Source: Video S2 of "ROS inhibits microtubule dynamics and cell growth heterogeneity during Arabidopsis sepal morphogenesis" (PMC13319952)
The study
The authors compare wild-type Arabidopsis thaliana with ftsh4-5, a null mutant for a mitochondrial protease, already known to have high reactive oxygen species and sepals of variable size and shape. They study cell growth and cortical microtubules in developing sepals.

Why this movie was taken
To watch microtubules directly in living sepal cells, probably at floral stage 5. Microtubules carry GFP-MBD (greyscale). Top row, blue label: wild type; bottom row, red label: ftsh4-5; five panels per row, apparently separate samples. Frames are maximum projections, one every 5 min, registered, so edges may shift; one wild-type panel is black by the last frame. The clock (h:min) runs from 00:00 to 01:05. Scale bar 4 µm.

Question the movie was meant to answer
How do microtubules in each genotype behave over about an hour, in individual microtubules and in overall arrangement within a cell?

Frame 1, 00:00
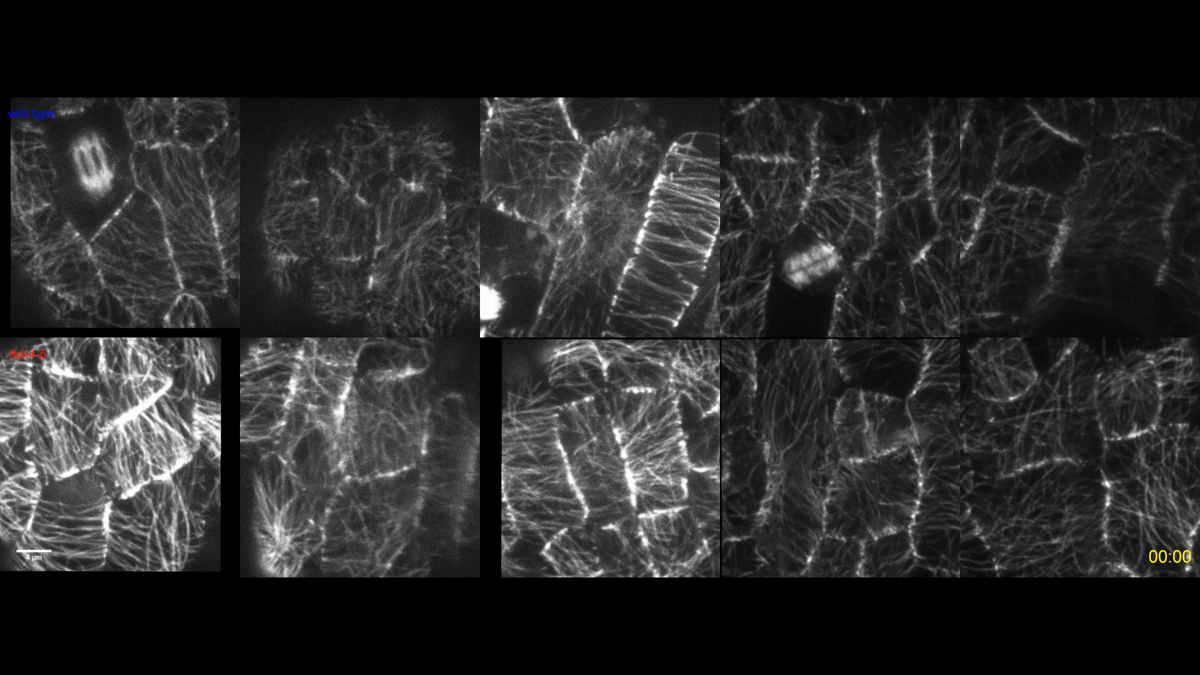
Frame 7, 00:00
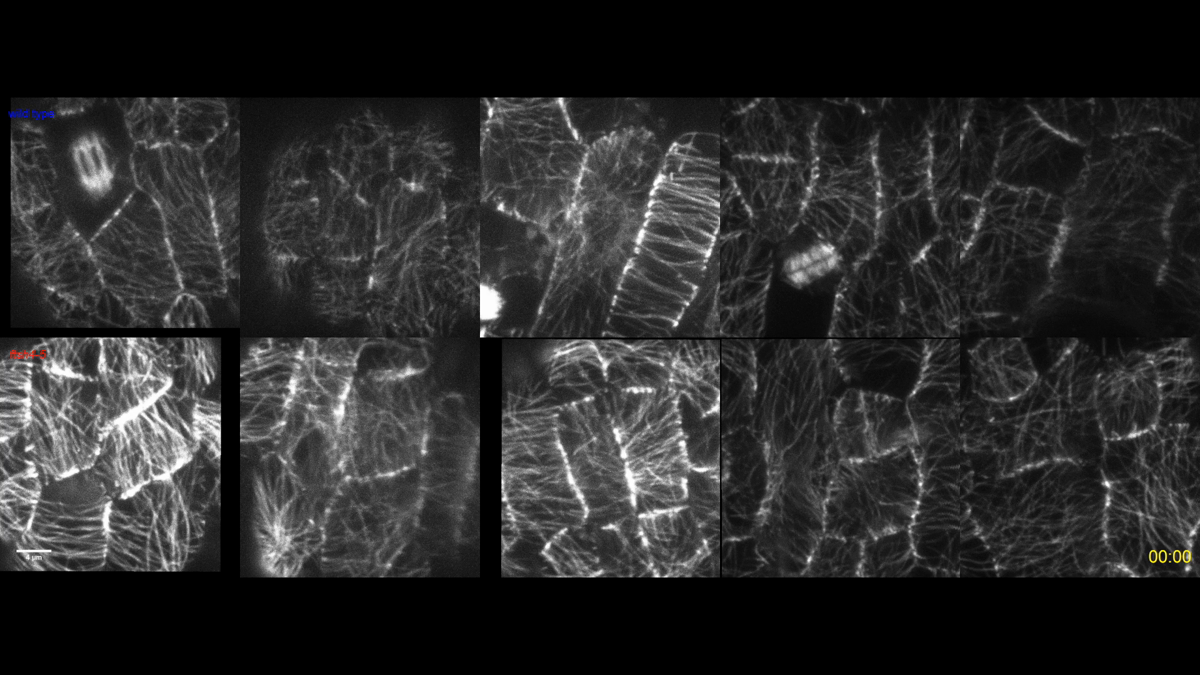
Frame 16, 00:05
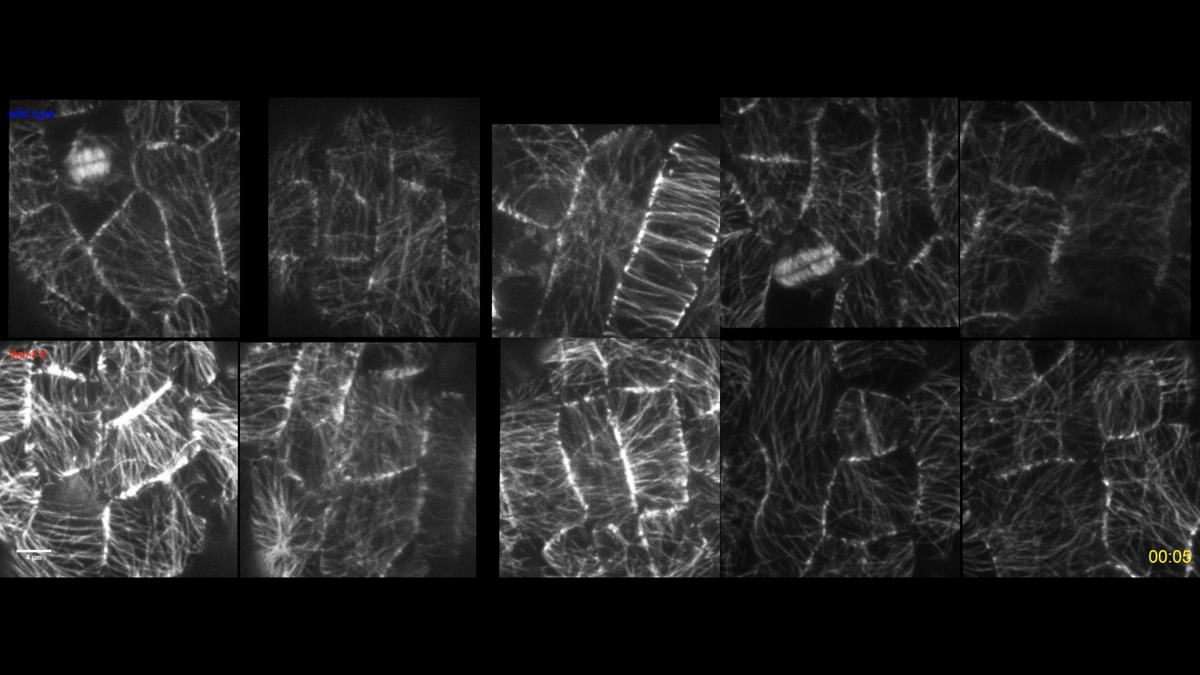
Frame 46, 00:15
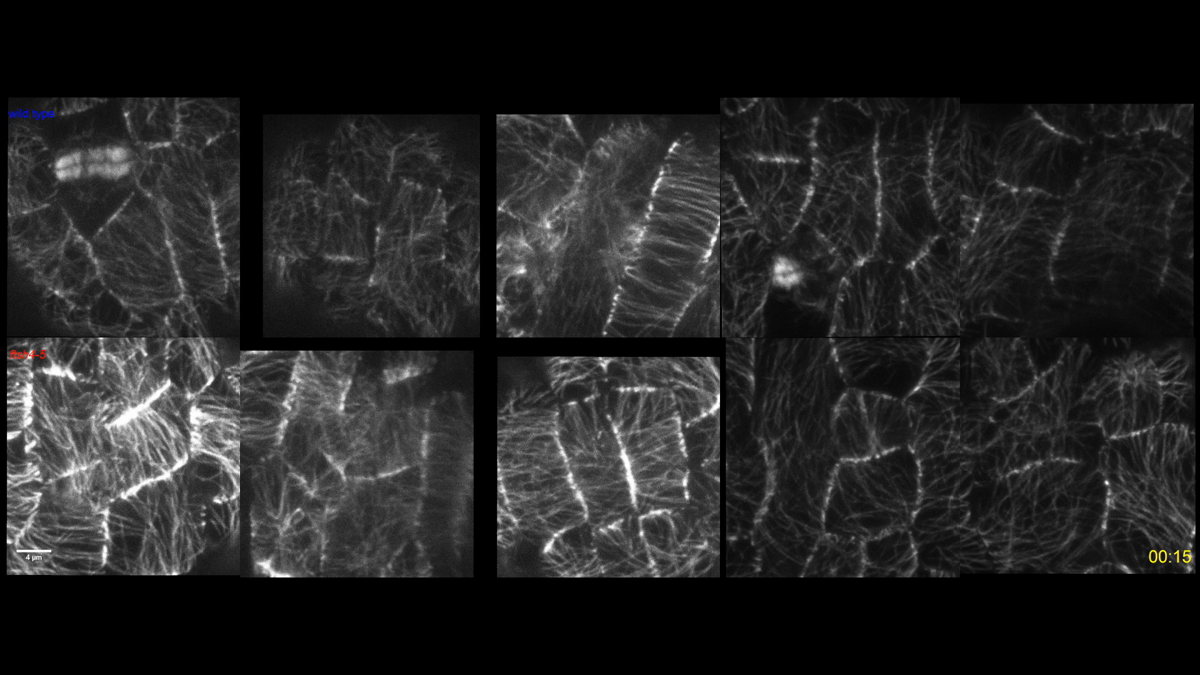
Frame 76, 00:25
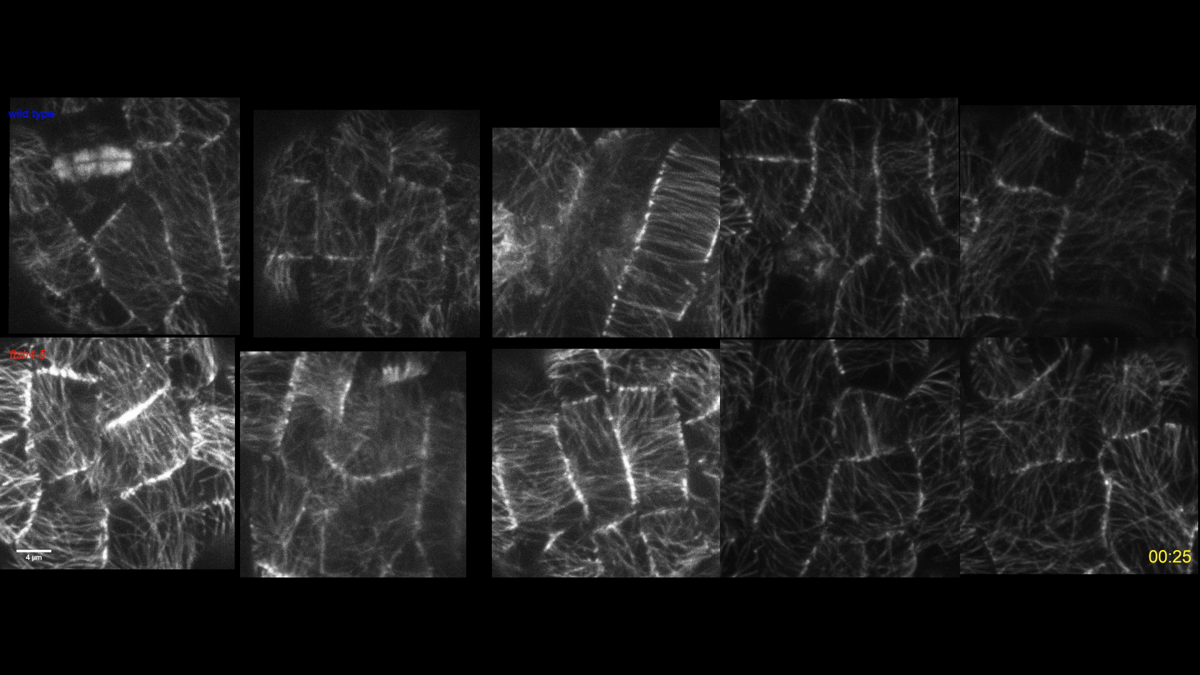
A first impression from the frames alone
A mutant cell appears to turn its whole array to a new direction through a disordered intermediate. By the notes, its microtubules share one oblique direction until about 00:20, form a crossing mesh at 00:30-00:40, then lean the opposite way and become steep and better aligned by 00:55-01:05, staying equally sharp. Neighbouring transverse cells keep their direction, so this looks cell-autonomous. Passing through a mesh, rather than rotating smoothly, suggests loss of the old alignment followed by selection of a new one (inference). If such switching is commoner in ftsh4-5, it could link high ROS to variable growth direction, but one cell cannot show that.

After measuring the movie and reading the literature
One mutant sepal cell rebuilds its microtubule direction
Over about an hour, 1 of 18 measured sepal cells, an ftsh4-5 mutant cell, exchanges its slanted microtubule array for a fan of other directions after a disordered period, although the paper says that cell-scale direction did not change; whether the mutation matters is untested.

Three tests this claim needs could not be run: angle at fixed depth in the original stacks, tracking of growth and severing, and a blinded count of all cells. Cause and mechanism are therefore untested.

Plant cells steer growth partly by the direction of microtubules under the membrane. The first reader saw one ftsh4-5 cell turn its array through a disordered stage. In 18 hand-drawn cell regions (12 mutant, 6 wild type), one mutant region turned more than 45 degrees, and none of the wild-type ones did. It matches the description: the broad lower-left cell of the fifth mutant panel.

Its array averages 36 degrees over 0-15 min and 133 degrees over 50-65 min, horizontal being zero. The early direction drops from 73% to 5% of filament weight and the later one rises from 6% to 63%. Order falls from 0.41 to 0.05 at 30 min and returns to 0.41. A vector permutation test gives p=0.0001, although an angle-only test gave 0.086. Walls and sharpness hold.

The reader's wording needs narrowing. The left and right parts turn by different routes, one by steep angles and the other through horizontal, so some of the low order, mainly at 45-50 min, is disagreement between parts. The end is a fan, no better aligned than the start, with a partial return at 45 min. The cell above also turns, by 28 degrees, so cell autonomy is not shown.

The best explanation is real, unsynchronised replacement of the array on this face. A change in imaged depth remains possible.

The link to the mutant is open. Turned tiles are as common in wild type (25 of 303) as in ftsh4-5 (25 of 359), but three wild-type panels contain dividing cells. Corrected tests pick 3 of 12 mutant and 0 of 6 wild-type regions, one of them a 15 degree turn. At stage 7, turned tiles are commoner in ftsh4-5, mostly in one panel.

The paper reports brief crisscrossing followed by return to longitudinal, and says cell-scale orientation did not change over 65 min. Figures 2, 5 and 6 and Figure S6 do not plot hour-long angles. Meristem cells are already known to form a mosaic of turning and stable arrays, and hormone-treated hypocotyl arrays turn within 60-120 min.

What is left is one cell that is an exception to one sentence: a new case of a known kind.

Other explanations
1. Depth or cell-face change (0.15). For: no z-stacks; late dark patch at the upper right. Against: in a maximum projection both layers would have to exchange gradually while walls and sharpness hold. Brightness does not settle it: it falls 38 to 25 here and 51 to 35 and 40 to 29 in neighbours.
2. Registration, drift or rotation (<0.02): walls fixed within about 2 px; right neighbour turns 2 deg.
3. Structure-tensor noise in a weakly ordered cell (about 0.03): explains the jumpy mid-period angles and the 34 deg interleaved null, not the early-late exchange of filament weight.
4. Cell-cycle change (about 0.1; would still be a real change): dividing cells occur in wild-type panels at this stage; no band, spindle or new wall is seen in this cell.
5. Gradual local rotation rather than a mesh: not excluded. The right part passes through horizontal in steps (26, 26, 7, 10, 180, 169). The low whole-cell order at 30 min, with three angle classes near 0.3 each, favours a mesh then, but 5 min sampling cannot separate the two.
6. Mutant- or ROS-specific switching: untested, with measurements on both sides.

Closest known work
Nearest: PMC3871827 (opened). Arabidopsis shoot meristem, per-cell array angle every 20 min for 160 min; the periphery is a mosaic of reorienting and stable cells, and turning goes with locally varied orientation. Same: unprovoked turning beside stable cells within about an hour. Left as new here: one sepal cell, in ftsh4-5, seen at 5 min steps with its disordered period.
PMC4203123 (opened): hypocotyl arrays reorient within 60-120 min of hormone, oblique ones fastest, beginning with discordant microtubules. Same time scale and route; differs in being induced and ending transverse.
PMC10095967 (opened): model of light-induced switching by severing at crossovers with lock-in. Theory, induced.
PMC6651120 (opened): hypocotyl populations scored in classes including 'random'; no single-cell time course.
PMC6203401 (search abstract only): ROS and conical petal cells.

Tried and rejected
Panel 1 ftsh4-5 cells as the target: they turn only 2-17 deg. Angle-only permutation (p=0.086) was followed by a nematic vector test chosen afterwards, because shuffled opposed arrays cancel; both are reported. Wild type as proof of equal switching: dropped. The two wild-type turns (35 and 30 deg net; p=0.066 and 0.031) do not pass correction for 18 tests, and three wild-type panels contain divisions. Mutant excess: also not claimed. Stage 7 has 58/395 ftsh4-5 against 35/443 wild-type turned tiles, but 47 of the 58 come from one of three panels, and tiles overlap. Regions were hand drawn and not every cell was measured.

